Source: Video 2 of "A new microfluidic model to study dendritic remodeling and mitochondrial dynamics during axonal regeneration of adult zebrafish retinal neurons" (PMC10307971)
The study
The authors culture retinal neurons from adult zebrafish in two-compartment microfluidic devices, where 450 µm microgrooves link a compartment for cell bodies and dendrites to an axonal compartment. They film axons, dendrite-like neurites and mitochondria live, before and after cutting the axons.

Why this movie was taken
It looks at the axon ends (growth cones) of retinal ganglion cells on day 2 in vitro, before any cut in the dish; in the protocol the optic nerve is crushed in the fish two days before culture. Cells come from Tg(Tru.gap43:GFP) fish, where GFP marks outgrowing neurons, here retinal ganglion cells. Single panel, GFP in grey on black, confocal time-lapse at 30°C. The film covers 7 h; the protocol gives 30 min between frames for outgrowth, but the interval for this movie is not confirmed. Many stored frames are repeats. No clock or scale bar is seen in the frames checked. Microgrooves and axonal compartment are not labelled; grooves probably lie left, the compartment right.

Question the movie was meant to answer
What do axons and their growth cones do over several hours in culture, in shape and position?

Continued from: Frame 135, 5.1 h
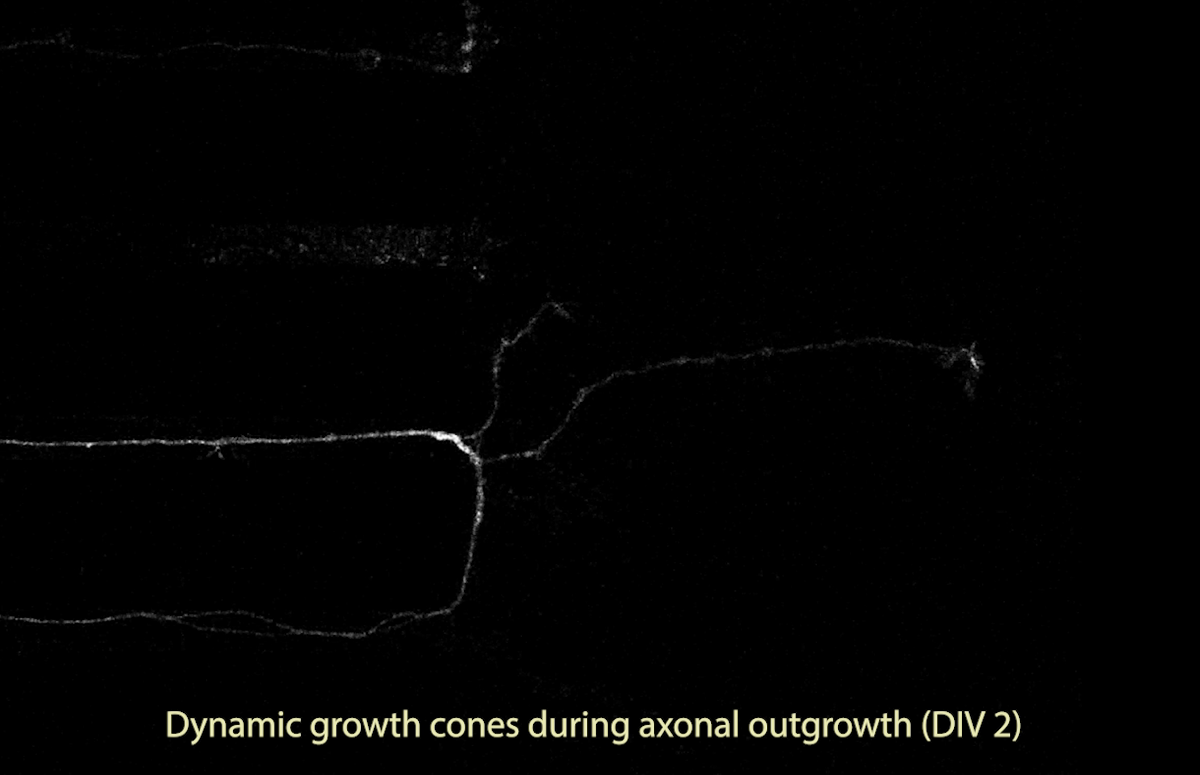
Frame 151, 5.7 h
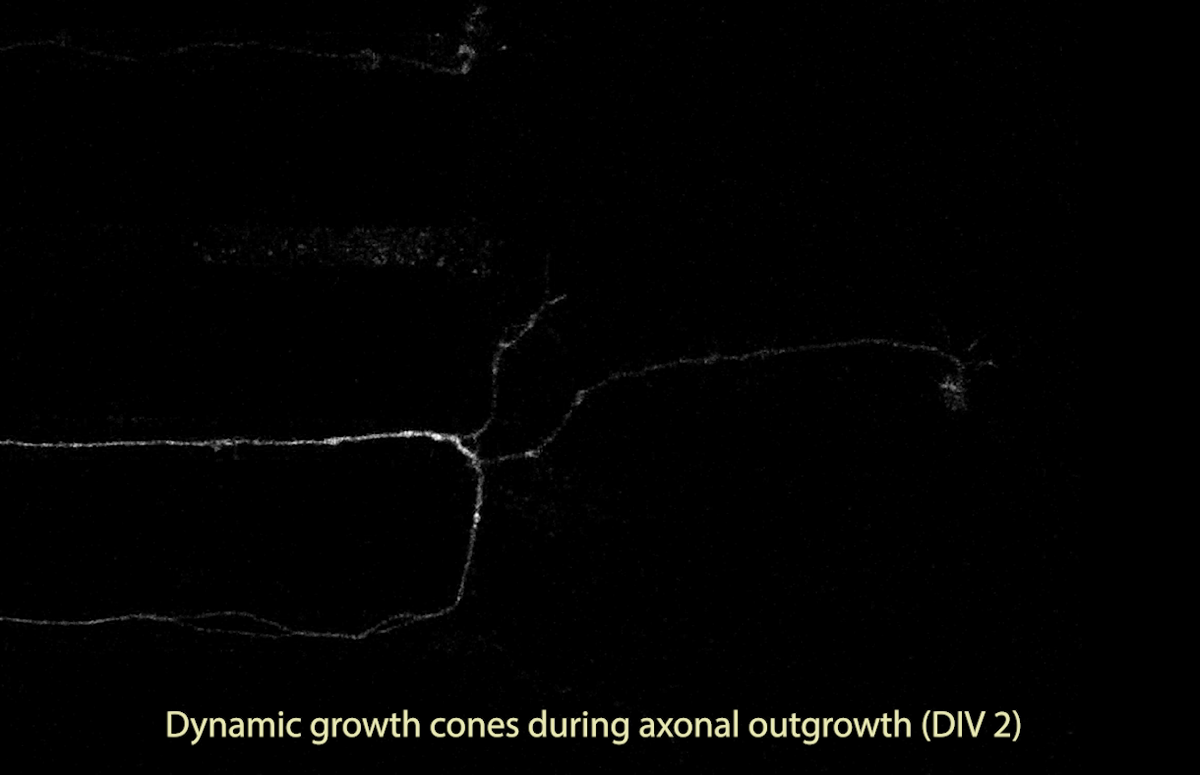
The far axon has stopped extending outward and is reorienting its growth cone. The bar across its path has become a ragged lobe displaced to the flank that carried the veil at 5.1 h, and the shaft's end now curves toward it. That asymmetry now looks like the start of a turn, though two thin filopodia still probe outward from the bend, so a new split remains possible. Actin protrusion and adhesion probably strengthened on that flank and drew cytoplasm after them.

The forked process swaps its drooping fork for a short prong and a long faint filament pointing away from the main shaft, and regains small side spikes. It is probing again. The uppermost axon keeps its sideways process along the groove exit, now curving outward near its end, and has a bright knot at the corner.

The tuft inside the groove has shrunk to a bump without moving, again favouring a local sprout over a travelling growth cone. The shaft has straightened farther toward the exit. The groove-mouth swelling has lost about a fifth of its GFP and thinned into several smaller varicosities while the shaft within the groove brightened, so some of its contents probably moved back along the shaft.

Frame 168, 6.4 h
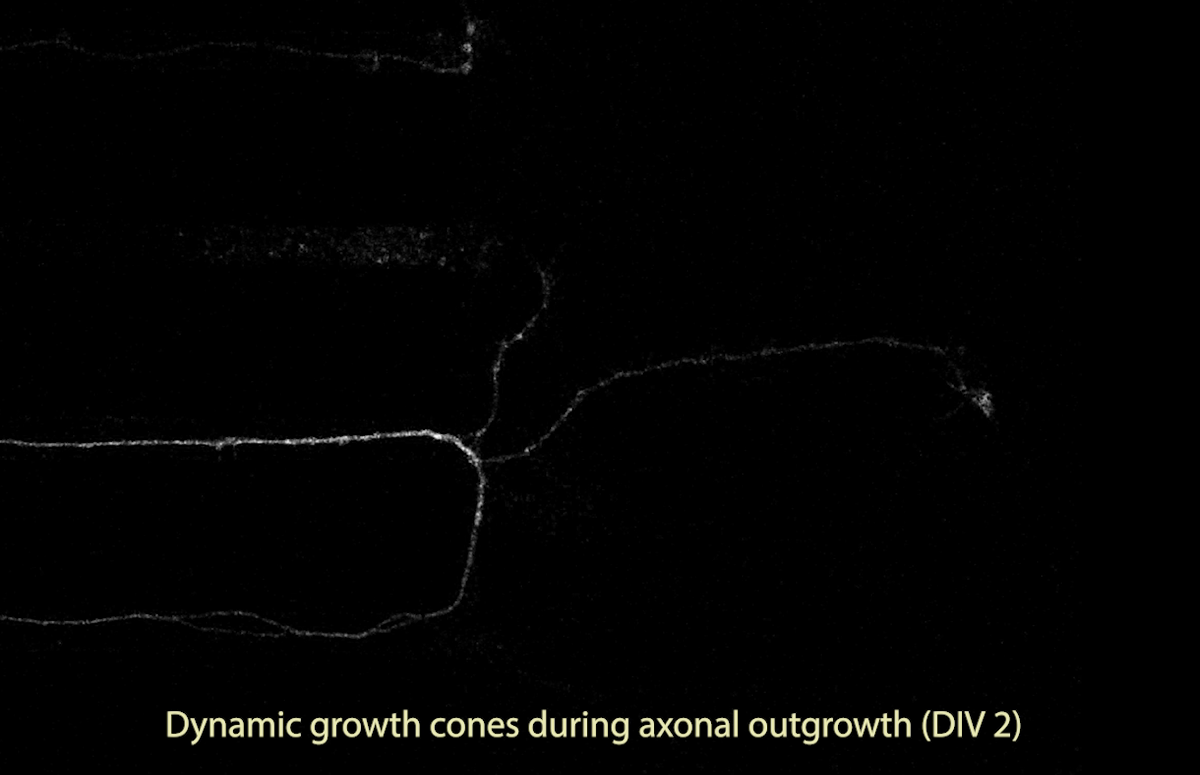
The far axon has swung onto the oblique course it began at 5.7 h and is growing again. Its ragged lobe has gathered into a compact, brighter wedge about one cone-width farther on, joined to the old shaft by a thin new segment beyond a sharp bend. The two outward filopodia are gone except for a faint stub at the bend, so the possible split did not develop. Two fine strands trail behind the cone where the lobe had been spread, probably retraction fibres still stuck to the substrate. The faint new segment is probably thin and not yet consolidated.

Nearer the groove, the kink that had bent this axon since 1.9 h has relaxed into a gentler curve, so the adhesion there has probably let go or slipped under the pull.

The forked process also resolves its choice: it has withdrawn the short prong and thickened along the path of the faint filament, as if cytoplasm had followed a filopodium. It now curves back toward the neighbouring groove.

The uppermost axon's sideways process still lines its groove exit, without advancing outward. The bump inside the groove stays put, further favouring a stationary sprout.

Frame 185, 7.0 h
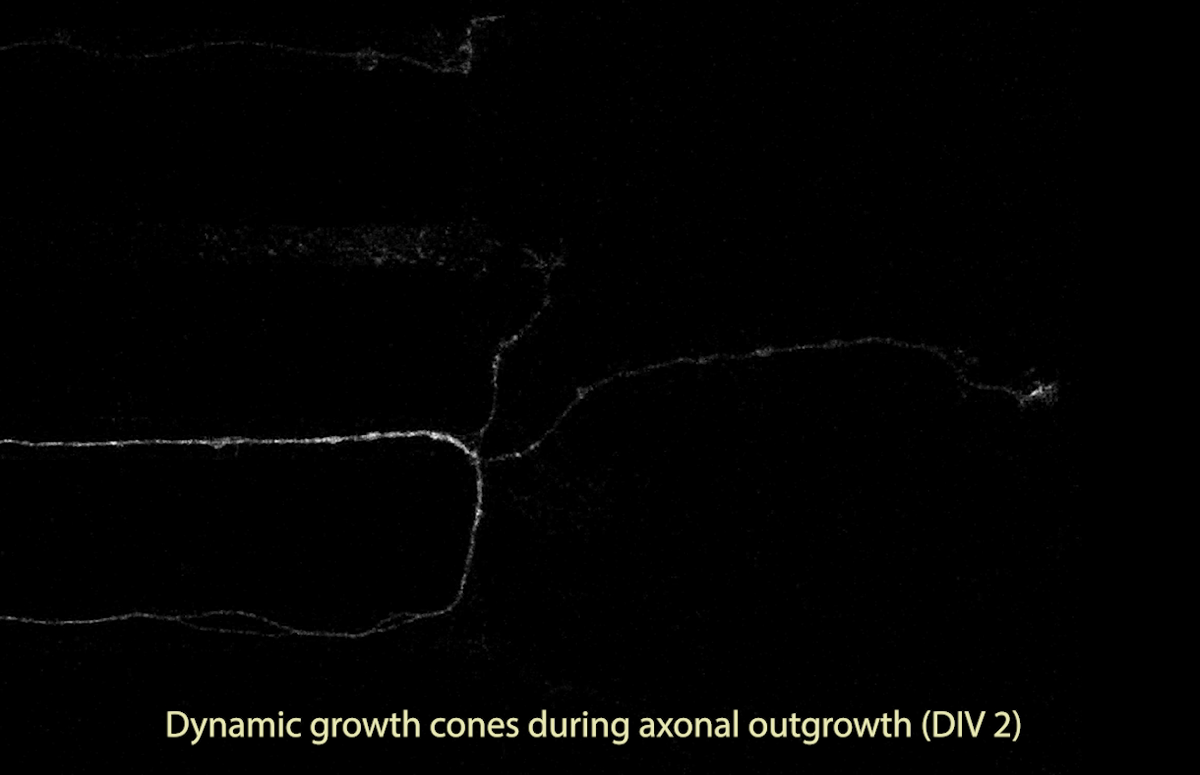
The far axon has turned back outward, so its oblique course at 6.4 h was a sidestep rather than a lasting change of direction. Its cone has moved on by more than its own width, leaving a thin new segment with two bends, and the compact wedge has reopened into a broad, ragged cone with a bright core. Actin protrusion has probably restarted on the outward side, with the bends held where adhesions persist. The trailing strands have shrunk to a short spur, fitting retraction fibres being withdrawn. The brightest varicosity on the older shaft still sits at the old branch point, where it has been since 3.2 h, so it marks a fixed site rather than cargo in transit.

The forked process ends in a star of short filopodia beside the neighbouring groove's exit, switching from extension to probing with little net growth. The uppermost axon has withdrawn its sideways process from the edge of the field and bent the end outward as a thin straight process, perhaps a filopodium; whether it consolidates is unknown.

Over 7 h, then, the far axon more than doubled its length beyond the groove, through repeated pauses, splits and corrections, while the forked process lengthened by roughly 60%.

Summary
Adult zebrafish retinal ganglion cell axons, primed by the earlier nerve crush, regrow through growth cones. From other work, actin drives probing, adhesions give traction, and microtubules consolidate the shaft; GFP shows only the resulting shape. The far axon remodelled its cone (0–1.9 h), sent out two arms (2.5 h), lost one and extended the other (3.2–3.8 h). It rebuilt and broadened its cone while advancing (4.5–5.1 h), paused and sidestepped (5.7–6.4 h), then grew outward again (7.0 h), growing to about 2.2 times its starting length beyond the groove exit. The forked process alternated between probing, advances (3.2 and 5.7–6.4 h) and small retractions. It lengthened by roughly 60% and ended in a star of filopodia beside the neighbouring groove's exit. The uppermost axon stalled, reached its exit corner at 4.5 h, ran sideways along the exit to the edge of the field (5.1–6.4 h), then bent a thin process outward (7.0 h). Strands at the groove mouth separated and rejoined, and the swelling there flattened. In other cultured axons, such zippering reflects adhesion between shafts competing with tension (PMC5478281). Within the groove, the shaft lost its bow (5.1–5.7 h) and made a local sprout.

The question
Growth cones keep changing shape, and position changes unevenly. The far cone went from ragged (0 h) to compact (1.9 h), slender (3.8 h), broad (5.1 h) and ragged again (7.0 h), gaining about four fifths of its outward ground after 2.5 h. Its shape did not predict its progress: it advanced both when slender (3.8 h) and while broadening (5.1 h). The forked process gained about a quarter as much length, and the uppermost axon almost none outward. The movie answers the question clearly for the sequence of shapes and relative positions, but partly overall: it follows only about three tips and holds just 12 distinct images, about 38 min apart if it spans 7 h, so shorter events are missed. Without a scale bar or confirmed interval it gives no absolute speeds. It cannot show the mechanism.

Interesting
1. The groove-mouth region loses about 43% of its GFP by 7.0 h, mostly after 5.1 h, when most of the far axon's growth was already done. The shaft inside the groove gains about as much as the mouth loses, and the far axon gains a similar amount, while the total over the connected axon changes little. So the swelling may have fed the tip, emptied backward, or both; a reserve for growth is only one reading. Confidence is low. Photoconverting a cytoplasmic or membrane label in the swelling would show where its contents go.

2. The distal far shaft keeps its course while the tip moves on: the varicosity at the old branch point stays put from 3.2 to 7.0 h, and the 7.0 h bends record the sidestep. Only the stretch nearest the groove straightened, as its kink relaxed at 6.4 h. This suggests new length is added near the tip beyond adhesions, with moderate confidence; elsewhere, axonal material has been seen to flow forward in bulk (PMC11524947). Photobleached marks on labelled microtubules, or local weakening of adhesion, would test it.

3. One process curves back into the neighbouring groove, where two strands part and rejoin at nearly the same places for 7 h. It could be a branch running with another fibre, or a second axon bundled with the first. I cannot tell which, though the paired strands make more than one fibre there likely. Sparse two-colour labelling or filling one cell with dye would settle it, and would also clarify the separating strands.

